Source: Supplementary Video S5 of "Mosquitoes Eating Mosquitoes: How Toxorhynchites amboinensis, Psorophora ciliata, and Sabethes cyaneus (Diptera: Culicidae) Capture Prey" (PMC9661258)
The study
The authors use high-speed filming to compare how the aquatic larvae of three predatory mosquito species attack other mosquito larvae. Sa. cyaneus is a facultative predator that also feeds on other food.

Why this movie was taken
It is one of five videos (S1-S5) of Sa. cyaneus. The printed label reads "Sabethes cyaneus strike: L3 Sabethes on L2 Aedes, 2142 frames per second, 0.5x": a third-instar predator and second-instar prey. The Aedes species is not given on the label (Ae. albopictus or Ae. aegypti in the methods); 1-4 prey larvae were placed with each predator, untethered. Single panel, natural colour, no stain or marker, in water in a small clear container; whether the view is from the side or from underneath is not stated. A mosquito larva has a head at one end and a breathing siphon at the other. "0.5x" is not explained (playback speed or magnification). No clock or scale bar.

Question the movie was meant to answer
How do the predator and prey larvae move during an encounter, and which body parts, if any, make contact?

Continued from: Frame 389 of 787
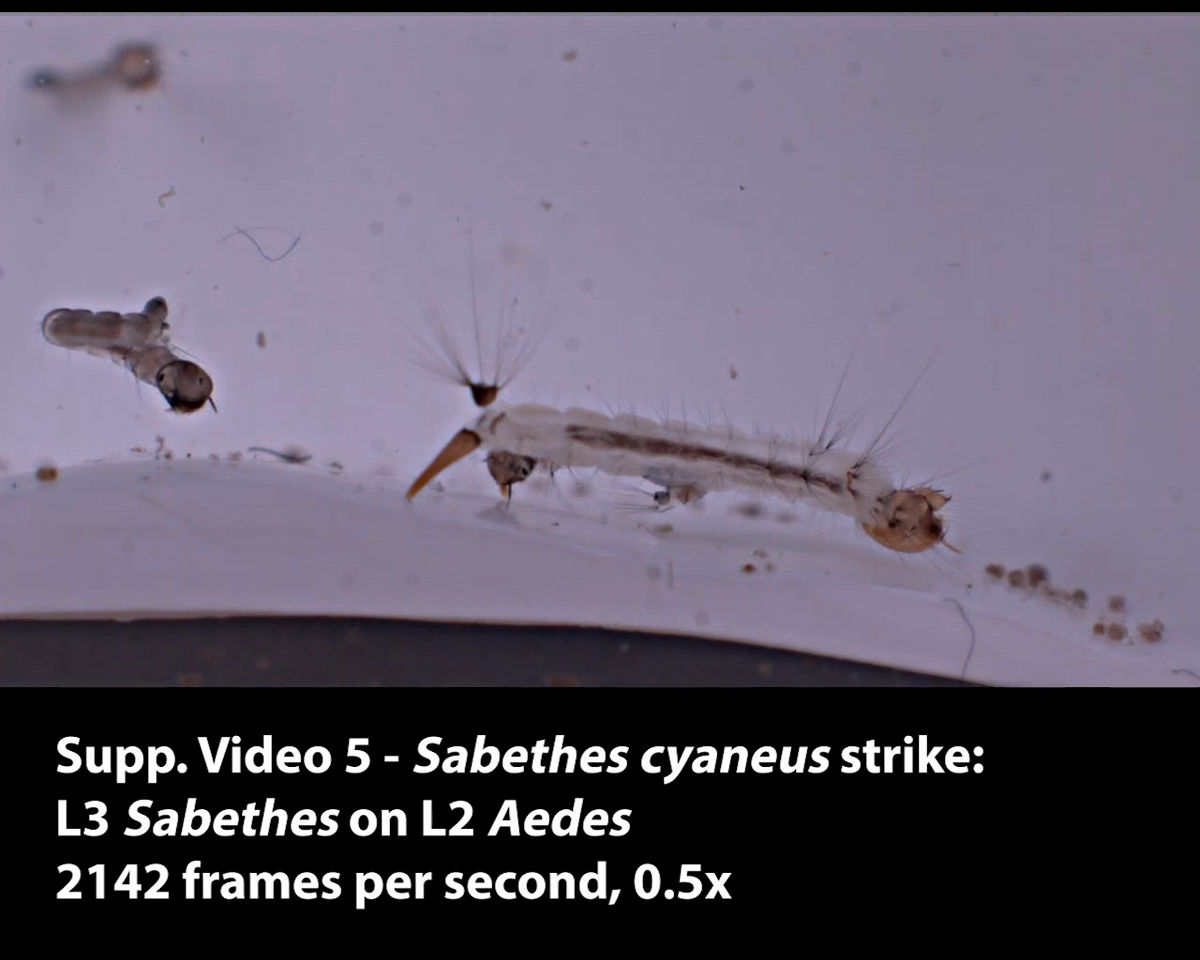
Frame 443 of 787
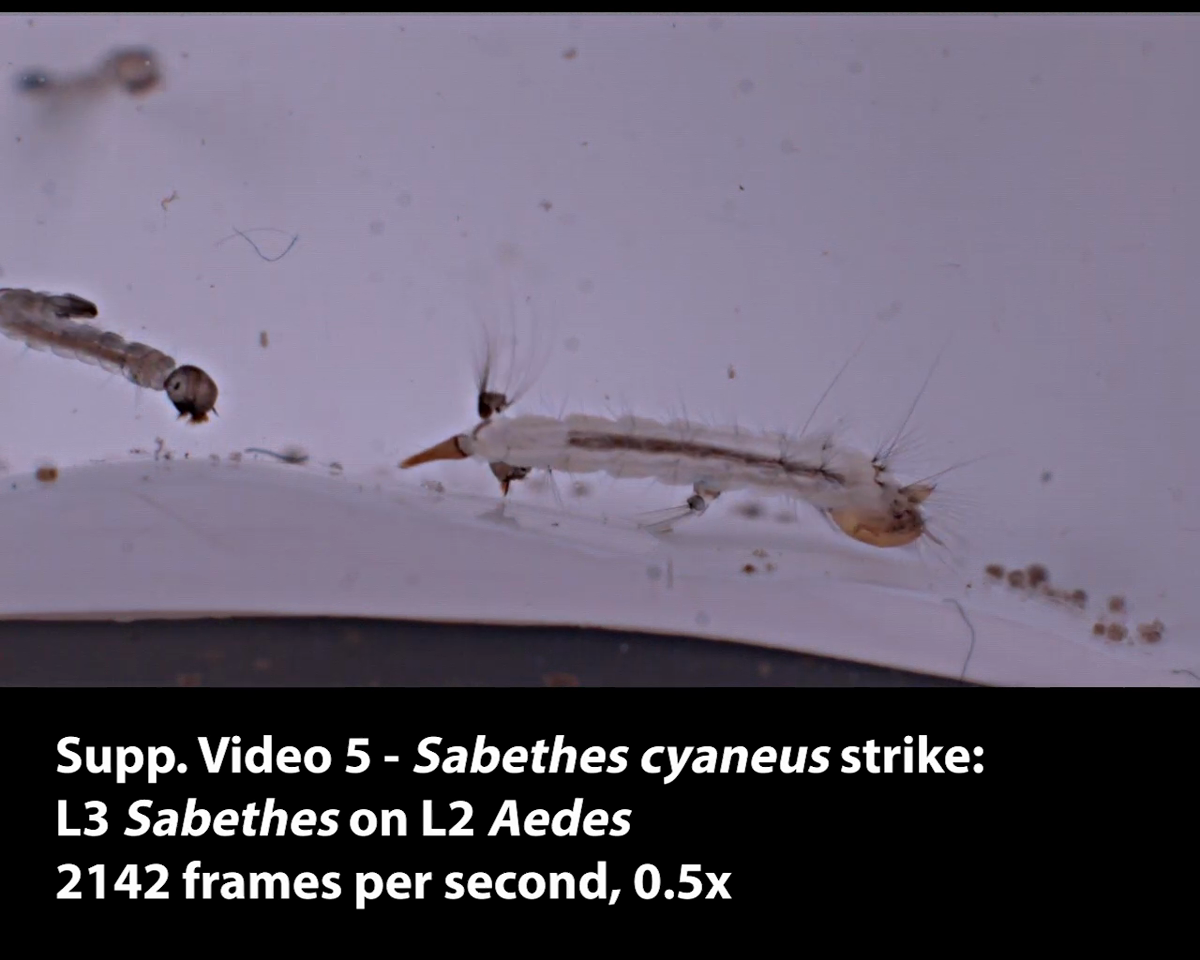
The *Sabethes* makes its first clear movement, probably the start of its strike, and the tail leads. About halfway through, its siphon begins to reach outward and swing up toward the trunk's line, slowly then faster, before drawing back in. Its head follows roughly 11 milliseconds after the siphon's start, pulling back toward the thorax and turning so that the smooth head capsule shows where the face was. The whole visible motion takes about 14 milliseconds at one movie frame per camera frame. The bristle fan on its tail narrows as the anal segment tilts. Siphon and fan stay on opposite edges of the trunk and the gut stripe keeps its place, so the body is probably beginning to bend out of the viewing plane rather than roll.

The second *Aedes* is the likelier target: its head stays near the predator's tail, while its bristled tail end first slides a little farther along the predator's abdomen and then stops. Touch or water movement from this larva may be the trigger, but contact is not resolved, and a startle or swimming stroke remains possible.

The first *Aedes* continues its second stroke, its bend sliding tailward while its head barely moves.

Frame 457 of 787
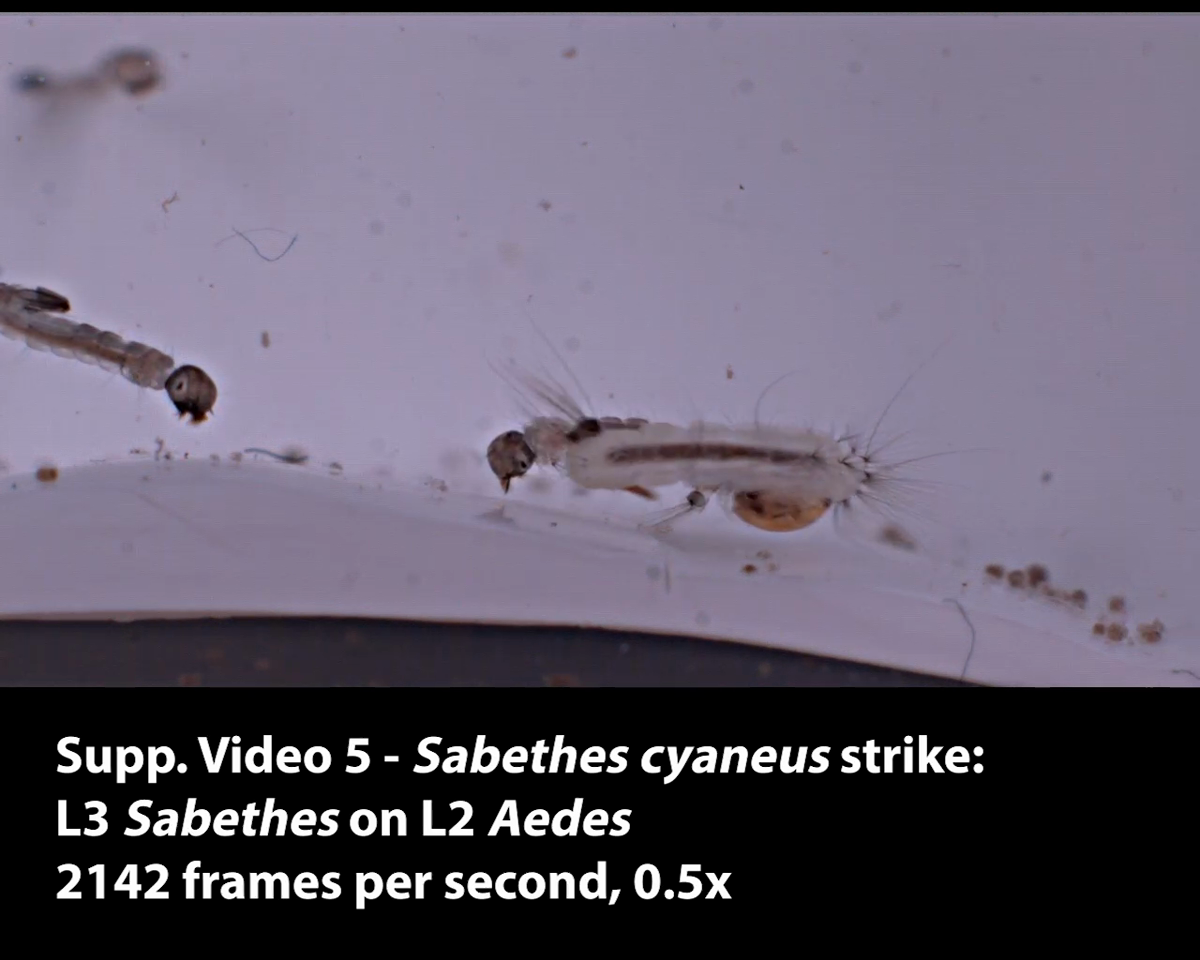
The *Sabethes* now strikes, curling both ends of its body at once so that head and tail close toward each other around the hind end of the second *Aedes*. Its siphon swings out of view near the trunk's end, then reappears folded forward beneath the abdomen, pointing toward its head. Its head slides back under the thorax, and its visible length shortens. Trunk partly covers both ends, so the curl is largely toward the far side, where the prey lies. One-sided longitudinal muscles probably shorten at front and rear almost together.

The double fold takes about 7 milliseconds at one movie frame per camera frame, far faster than the first *Aedes*'s strokes. It brings the mouthparts back without a full turn. The prey's bristled tail end now lies between the oncoming siphon tip and the oncoming face, with a visible gap on each side, so the tail may help pen the prey in.

The second *Aedes* hardly moves head or tail; its front segments are simply uncovered as the predator's tail withdraws. It shows no escape bend yet.

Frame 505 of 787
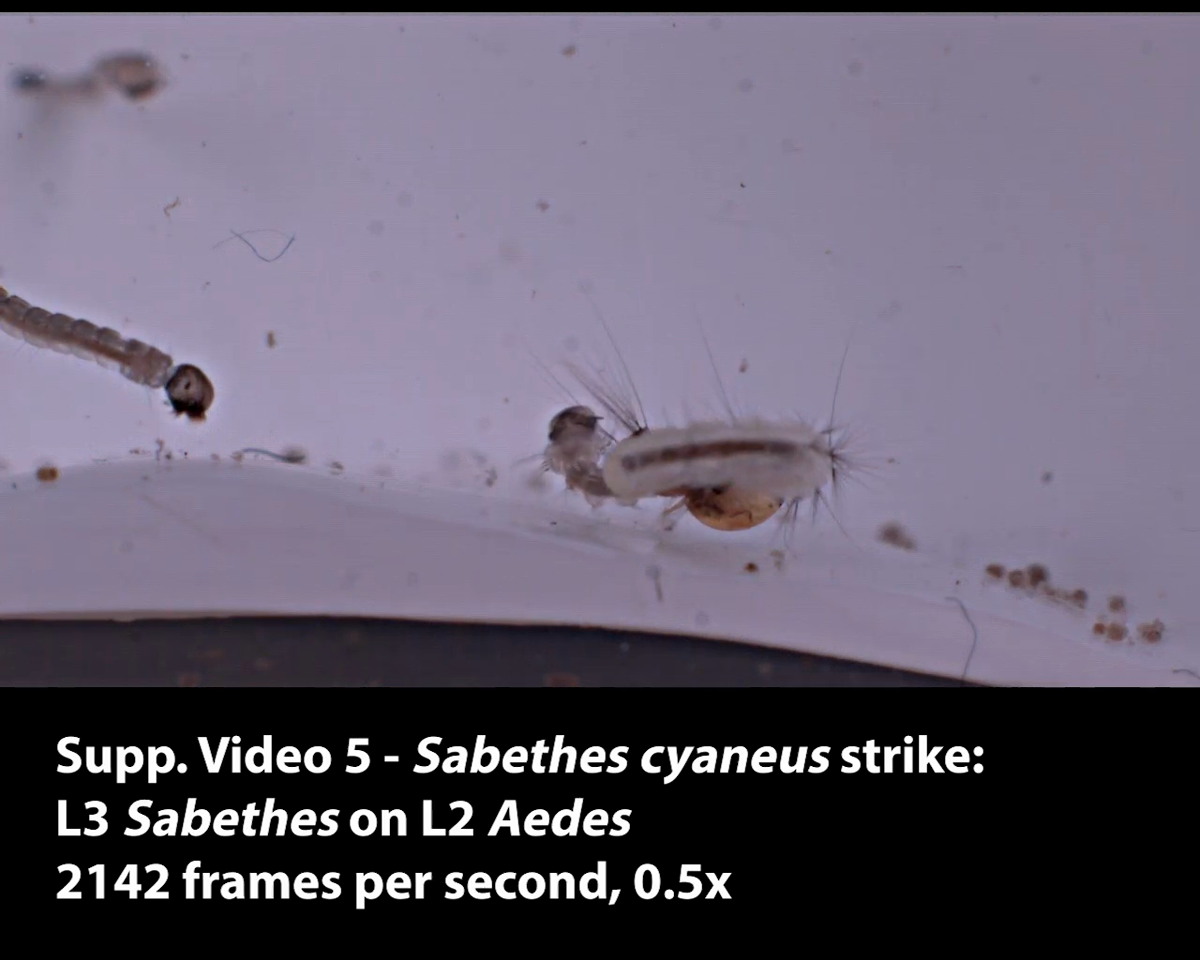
The *Sabethes* closes its curl on the tail end of the second *Aedes*. Within about 2 milliseconds, at one movie frame per camera frame, its siphon tip meets the prey's bristled tail end in view, then its face arrives from the other side and the tail end vanishes between them. The prey's tail had hardly shifted, so prey and mouthparts were brought together mainly by the predator's own fold. Mouthparts probably seize it here, though depth cannot be judged and the bite is not resolved.

The predator's visible trunk shortens for about 4 milliseconds, then barely changes for 18, its head tucked beneath the abdomen. Sustained contraction along the inner side probably keeps head and tail together. Thin amber prongs stick out from the head, probably an antenna or mouthpart, and the broader siphon reappears beside them.

The second *Aedes* reacts late. Its head first drifts about a third of its width toward the curl, which could be a pull from the tail. About 10 to 14 milliseconds after the predator's face arrives, the head begins to swing up and around and its front trunk drops, probably its first escape bend. The first *Aedes* simply continues its stroke, drawing its siphon out of view.

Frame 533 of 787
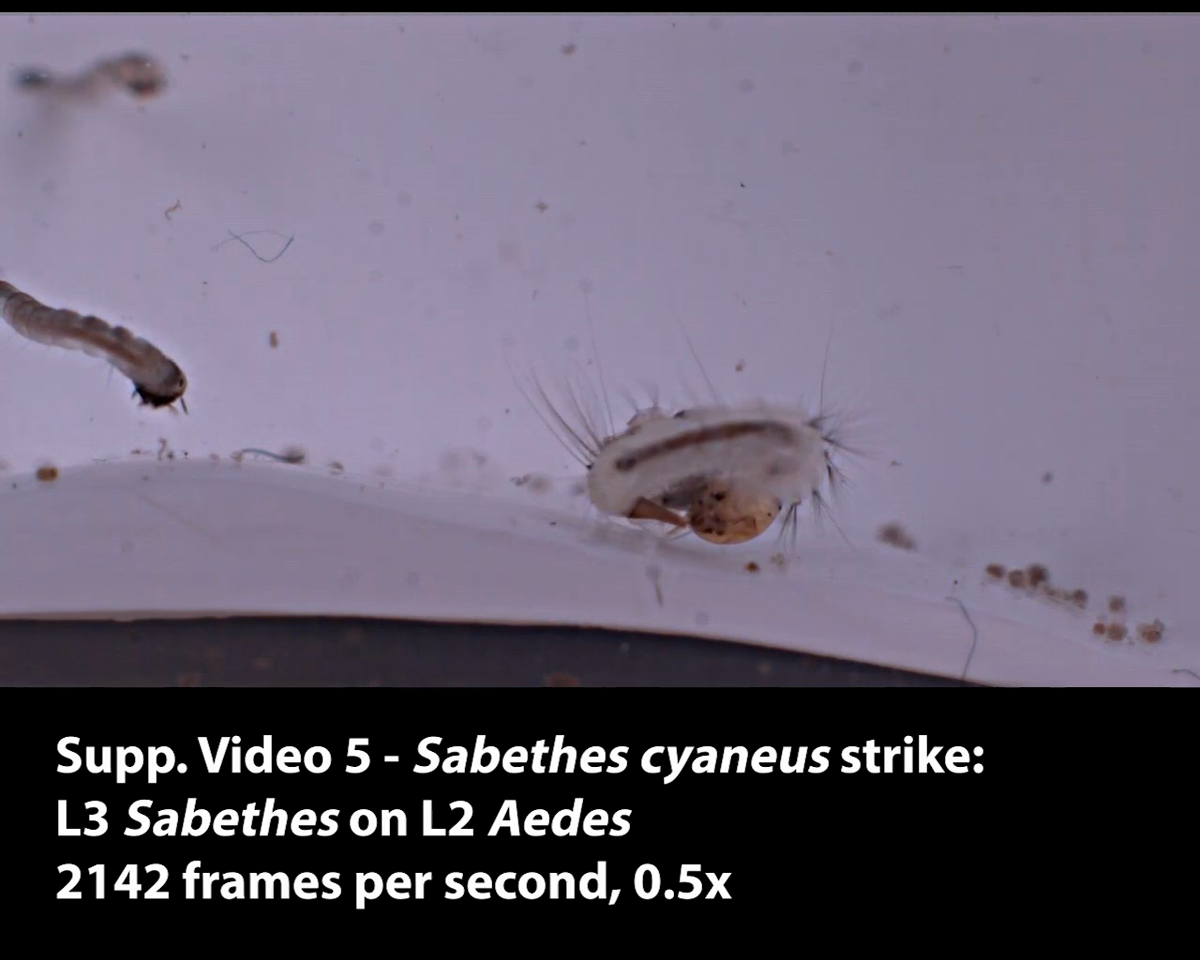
The *Sabethes* keeps its curl closed while the second *Aedes* folds or is drawn into it. Over about 13 milliseconds, at one movie frame per camera frame, the prey's head sweeps along the far side of the predator's trunk, moving more than a head width in the first half at a nearly steady speed, until almost hidden. Its front trunk wraps around the predator's bent tail end and disappears too. One-sided contraction of the prey's own muscles probably continues its escape bend, but a pull from hidden mouthparts could help; neither can be excluded.

The predator's trunk tilts, its bristle fan shifts around the tail bend, and more of the curl comes into view, probably because the struggling pair rolls together. The predator's broad brown siphon is now clear, lying in the loop with its tip beside the head and crossing the thin prongs that the head itself bears. Grey tissue between siphon, head and trunk, reaching the predator's face, is probably the hind part of the prey penned in the loop, though the bite remains hidden.

The first *Aedes* begins bending its front end again, a likely third stroke.

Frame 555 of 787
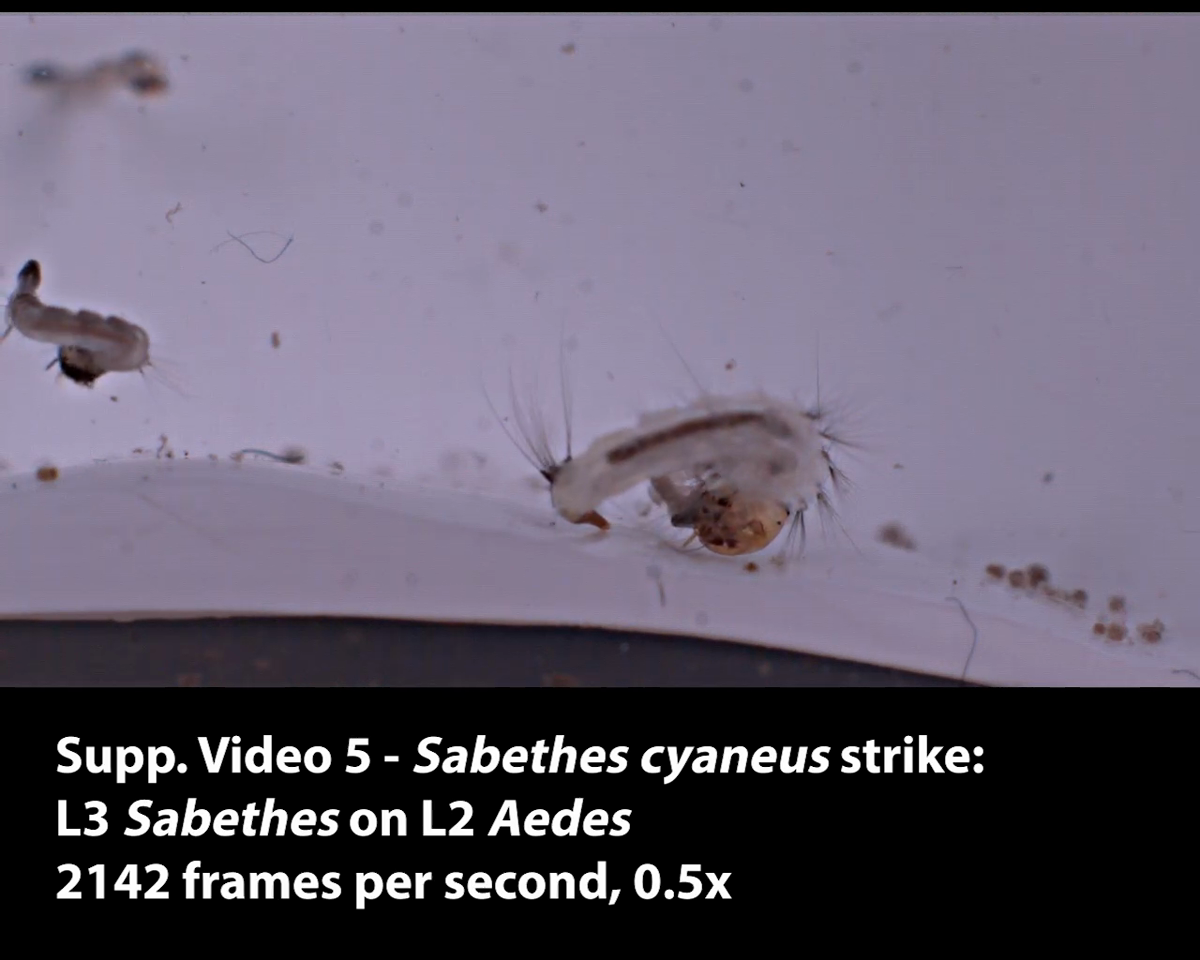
The *Sabethes* relaxes the tail half of its curl while keeping its front end bent, probably because its mouthparts now hold the second *Aedes*. Over about 10 milliseconds, at one movie frame per camera frame, its siphon draws steadily away from its head and the abdomen lengthens, yet the head stays tucked beneath the thorax. Rear inner-side muscles are probably relaxing while front ones stay contracted, though the struggling prey could also be pushing the loop open.

The opening gap reveals the prey's hind end against the predator's face: a blunt, grey, black-tipped tube like the prey's siphon seen earlier, with grey trunk arching away from it behind the predator. It stays there as the predator's siphon leaves. This strengthens the case for capture by the mouthparts at the tail and suggests the predator's siphon is not needed to keep hold, although the mandibles are unresolved.

The first *Aedes* folds its head beneath its thorax on the side of its first stroke, while its raised siphon keeps the opposite bend. That supports alternating contraction waves and routine wriggling.

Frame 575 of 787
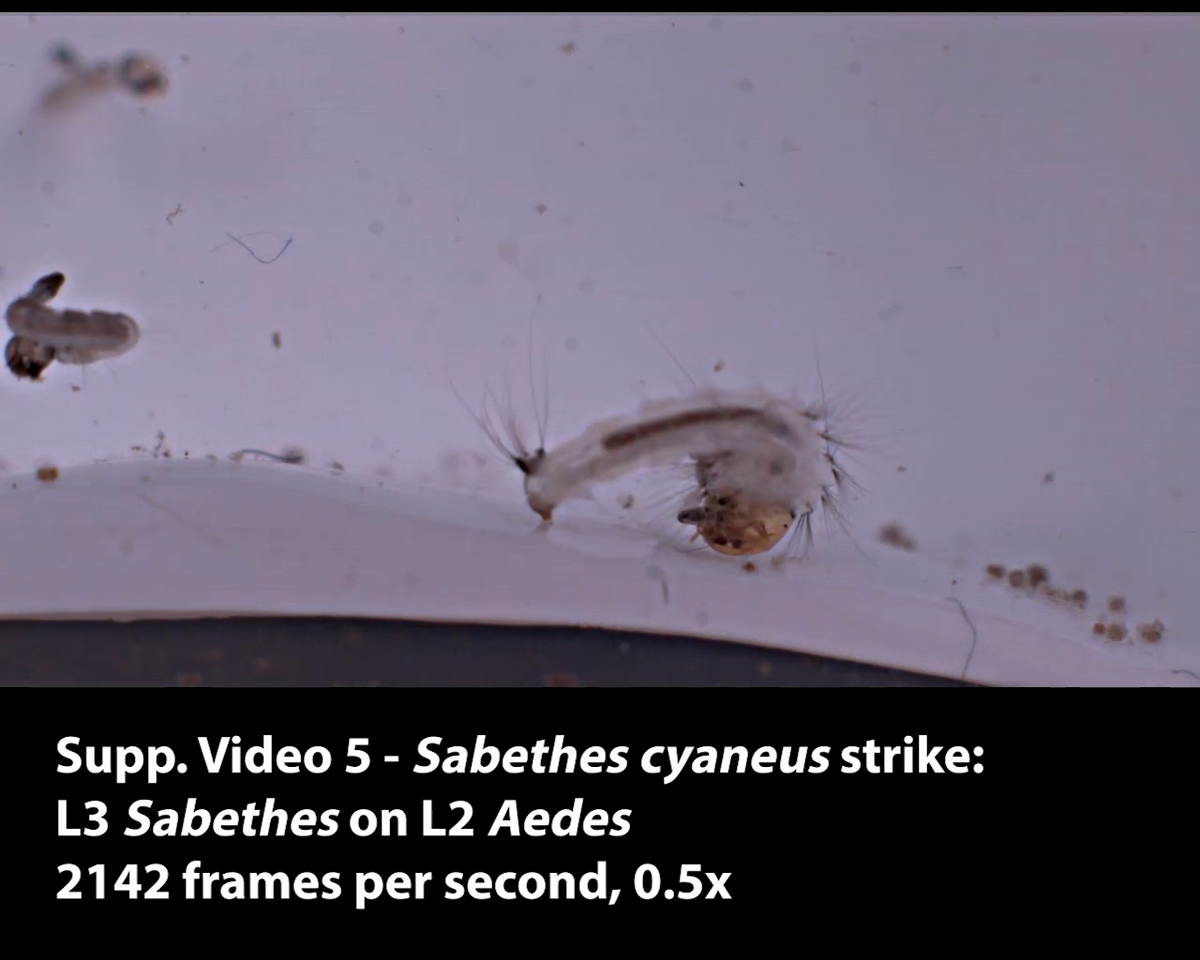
The *Sabethes* keeps opening the tail half of its curl while its head stays bent beneath the thorax, so its front end alone now seems to hold the second *Aedes*. Over about 9 milliseconds, at one movie frame per camera frame, its abdomen extends and its siphon swings steadily away from its face. Rear inner-side muscles are probably still relaxing, helped by body-fluid pressure and elastic cuticle, while front ones stay shortened.

The prey's hind end does not follow the tail. Its dark siphon stays at the predator's face, projecting past it, which fits a seizure near the tail. The grey prey trunk that ran inside the bend narrows and passes out of view behind the predator's thorax, so the rest of the prey probably lies folded on the far side. The prey may be moving itself there or being turned with the predator; the mandibles remain unresolved.

The first *Aedes* deepens its third stroke, its head sweeping back beneath the abdomen while its siphon tilts forward on the opposite side, so two opposing bends coexist. The distant third larva also bends, but nothing links this to the capture.

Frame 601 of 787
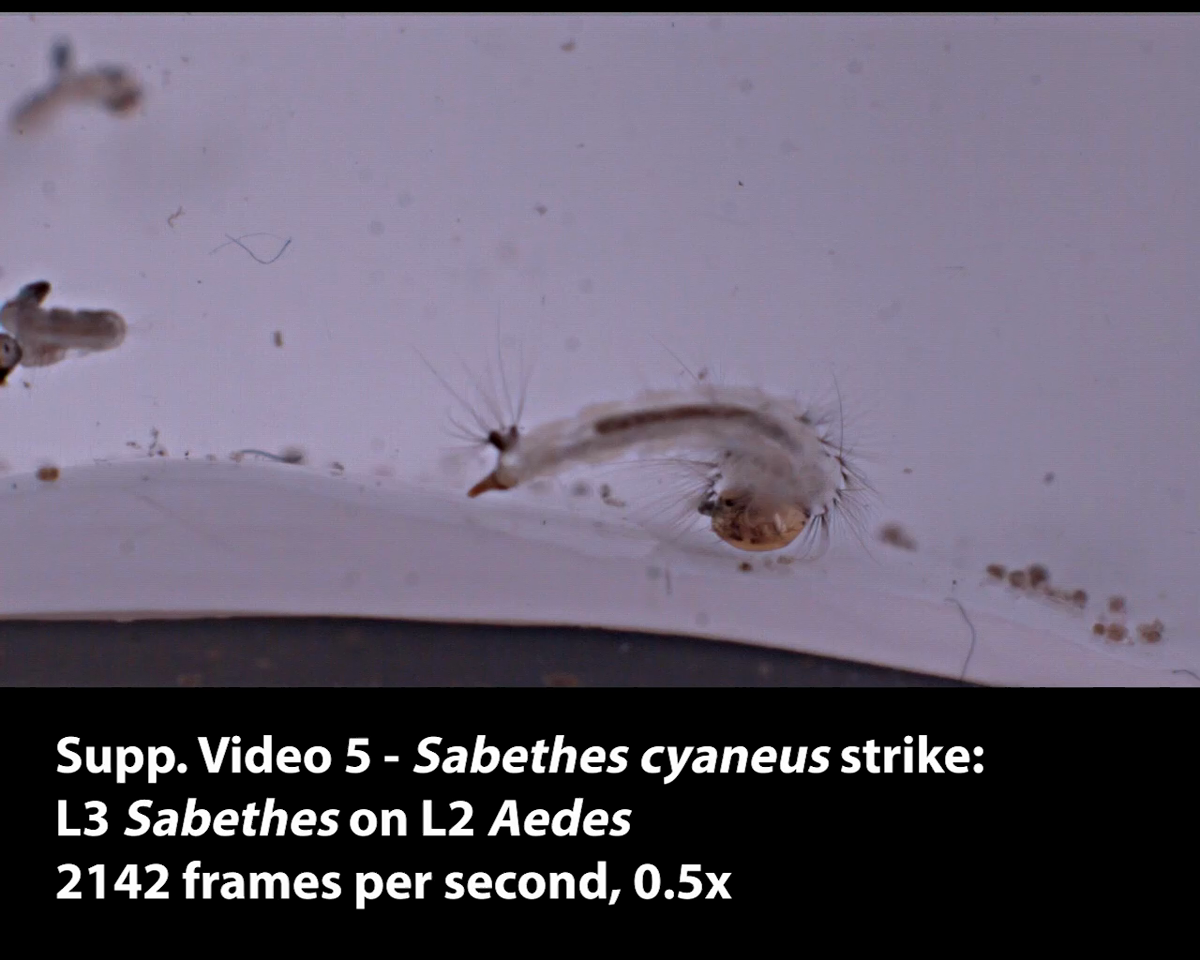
The *Sabethes* carries its catch with its head as the tail half of its body continues to unroll. Over about 12 milliseconds, at one movie frame per camera frame, its siphon moves steadily away from its face and swings out toward the line of the abdomen. Tail-end muscles are probably the last of the inner side to relax, while those behind the head stay shortened and keep the front hooked.

The head shifts slightly the opposite way, and the prey's dark siphon at its face moves with it. This favours a mouthpart grip over prey merely pressed in the loop, which is now open. The siphon projects a little less, and the last of the prey's trunk disappears behind the predator's thorax, whose own bristle tufts now stand out on both sides. The prey is being drawn in, folding, or turning out of view; swallowing cannot be claimed. No struggle is visible.

The first *Aedes* shifts away from the predator with its third stroke still bent, as its head leaves view.

